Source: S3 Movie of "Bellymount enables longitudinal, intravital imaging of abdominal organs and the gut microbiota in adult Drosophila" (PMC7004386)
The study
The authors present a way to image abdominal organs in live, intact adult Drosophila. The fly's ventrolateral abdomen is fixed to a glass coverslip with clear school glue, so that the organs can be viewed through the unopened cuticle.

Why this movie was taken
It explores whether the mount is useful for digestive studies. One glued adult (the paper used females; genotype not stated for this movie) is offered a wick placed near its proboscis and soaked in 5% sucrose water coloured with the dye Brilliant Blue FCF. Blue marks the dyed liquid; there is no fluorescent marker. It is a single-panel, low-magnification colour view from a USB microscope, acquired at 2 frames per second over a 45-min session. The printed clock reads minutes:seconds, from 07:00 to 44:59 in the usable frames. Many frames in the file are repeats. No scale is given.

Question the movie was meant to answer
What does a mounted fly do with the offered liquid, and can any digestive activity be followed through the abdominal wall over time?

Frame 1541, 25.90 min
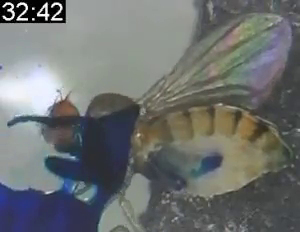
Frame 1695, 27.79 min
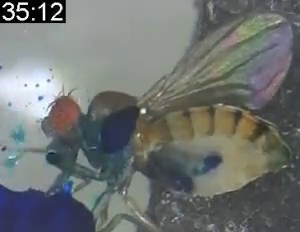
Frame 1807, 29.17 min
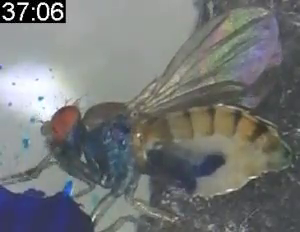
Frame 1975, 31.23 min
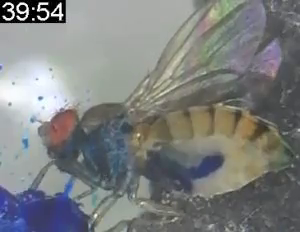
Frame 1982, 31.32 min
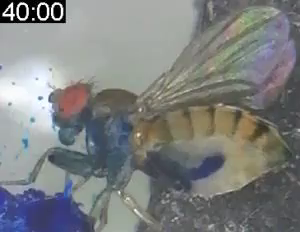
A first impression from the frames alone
Dyed meal spreads forward in the gut while the proboscis is retracted. Seen: from about 35:24 to 36:30 the head is raised, the mouthparts are clear of leg and wick, and the visible segment grows by nearly half toward the head; it meets the front dye by about 37:06 to 37:36. Known: the crop empties to the midgut between meals and gut muscle moves food both ways. Inference: stored meal is redistributed, and the forward growth may be meal arriving from the front or backflow from the rear part. A swallow just before the pause, loop rotation, or liquid draining from the thorax at the same time are alternatives.

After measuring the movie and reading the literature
Fly's gut keeps filling after drinking pauses
In one glued fly, a blue stretch of gut kept lengthening toward the head for about a minute while its mouth touched neither wick nor legs; the likeliest cause is drink already swallowed being passed on, but the direction of flow could not be shown.

A fly can go on moving a meal through its gut after it stops drinking, because liquid is first stored in the crop and released later. This movie shows one likely instance through the intact body wall: one fly, one event.

By 33 minutes the fly has a dark front region and a separate blue segment in mid-abdomen, with a paler gap between. From 35:24 to 36:36 the head is still and the mouthparts touch neither wick nor legs in 13 of 13 kept frames. In that time the segment's front edge moves from about x 200 to about 190, at times joining the front dye, while its rear edge stays at x 220. Joining becomes lasting at about 37:06, when the forelegs are again at the mouth. The edge shift, 23 px in 102 s, exceeds every other window measured (13 px at most), and dyed area rises by 70% or more at all four thresholds. The observation holds, with corrections: the growth is larger than stated, and the proboscis protrudes as a teal bulb.

Outside liquid is a poor explanation. The thorax drop shrinks at the same time, but flanking tissue and glass do not change, and four earlier brief gap fillings came while the thorax film was nearly constant. Sliding and exposure are also excluded by the fixed rear edge and the colour ratio.

The cause is less secure. A headward-moving edge is not headward flow: a tube closed behind and filled from the front looks the same. For supply from the front: gap and segment darken together, and front dye steps up before the lasting gap rise. Against: my expectation that the front lobe lightens when the gap fills failed as a rule (correlations -0.09 to 0.18; 2 of 4 dips matched), the lobe shows no lasting loss, points along the gap darken almost together, and the dye is too dark to weigh. A droplet near the face vanished just before the pause, so a last swallow may be the supply. If the front lobe is the crop, as its place in Fig 2A suggests, the join may be overlap only. Backflow remains possible.

A second mouth-free period shows no growth, but the gap was then already full, so it neither supports nor refutes. No other movie has a dye-fed fly.

The paper reports that compartments fill and shows one still. Crop-to-midgut movement is known from dissected flies. What remains is an undescribed detail of a known process, seen once; the cause is untested.

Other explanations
1. Swallow just before the pause, still in transit (0.2; compatible with the best explanation). For: a blue droplet before the face at 34:54-35:06 is gone at 35:12 with a foreleg over its place; liquid bridges near the mouth until 34:48; front dye steps up at 35:18. Against: growth goes on for over a minute with the mouth free.
2. Backflow from the segment or a hidden rear loop (0.17). For: the segment's darkest part lightens (index 0.93 to 0.88, blue/red 0.49 to 0.36); saturation can hide loss; the front lobe shows no lasting loss. Against: the segment zone darkens overall and its rear edge does not draw in.
3. Loop rotation, gut relaxation or pressure change (0.08). For: brief gap fillings at 24:06, 29:36 and 31:42 reverse by themselves. Against: head, abdomen and rear edge steady; the filled state lasts.
4. Outside liquid draining from the thorax (0.05). For: thorax index falls over the same minutes (correlation of levels with gap -0.91). Against: both are one-way trends; flanking tissue and glass are flat; 4 of 4 earlier gap peaks (22:06, 24:12, 29:36, 31:42) came with thorax index high and nearly flat (plots; values for three).
5. Exposure steps (35:18, 36:18-36:42): rejected, as normalised index, raw red and colour ratio agree.

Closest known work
Nearest opened: PMC5363830, adult D. melanogaster; crop pumps and crop contraction discussed as moving fluid to the midgut or to regurgitation. Same process; differs in dissected flies and contraction counts. Left as new: only the dye time course in one intact fly during a pause.
PMC7004386 (opened): same movie; compartments fill; pause not described.
PMC5681264 (opened): D. suzukii crop moves stored food to midgut; contraction assay in vitro.
PMC7920550 (opened): dyed food, crop size and transit in groups of flies.
PMC2933646 (opened): larval midgut junction limits mixing of food.
PMC5908842 (abstract only): blowfly bubbling, a lead for the teal bulb.

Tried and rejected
Lobe-to-gap transfer as a rule: failed, although read by eye as a precedent before testing. Repeat in a second mouth-free period: no growth, but no room to grow. Mass balance with four dark floors: depends on the floor. Half-rise order: unresolved. Travelling waves in the slowed section: none clear in the kept frames. Integrated index as a unique event: failed. Other movies as controls: no dye feeding.

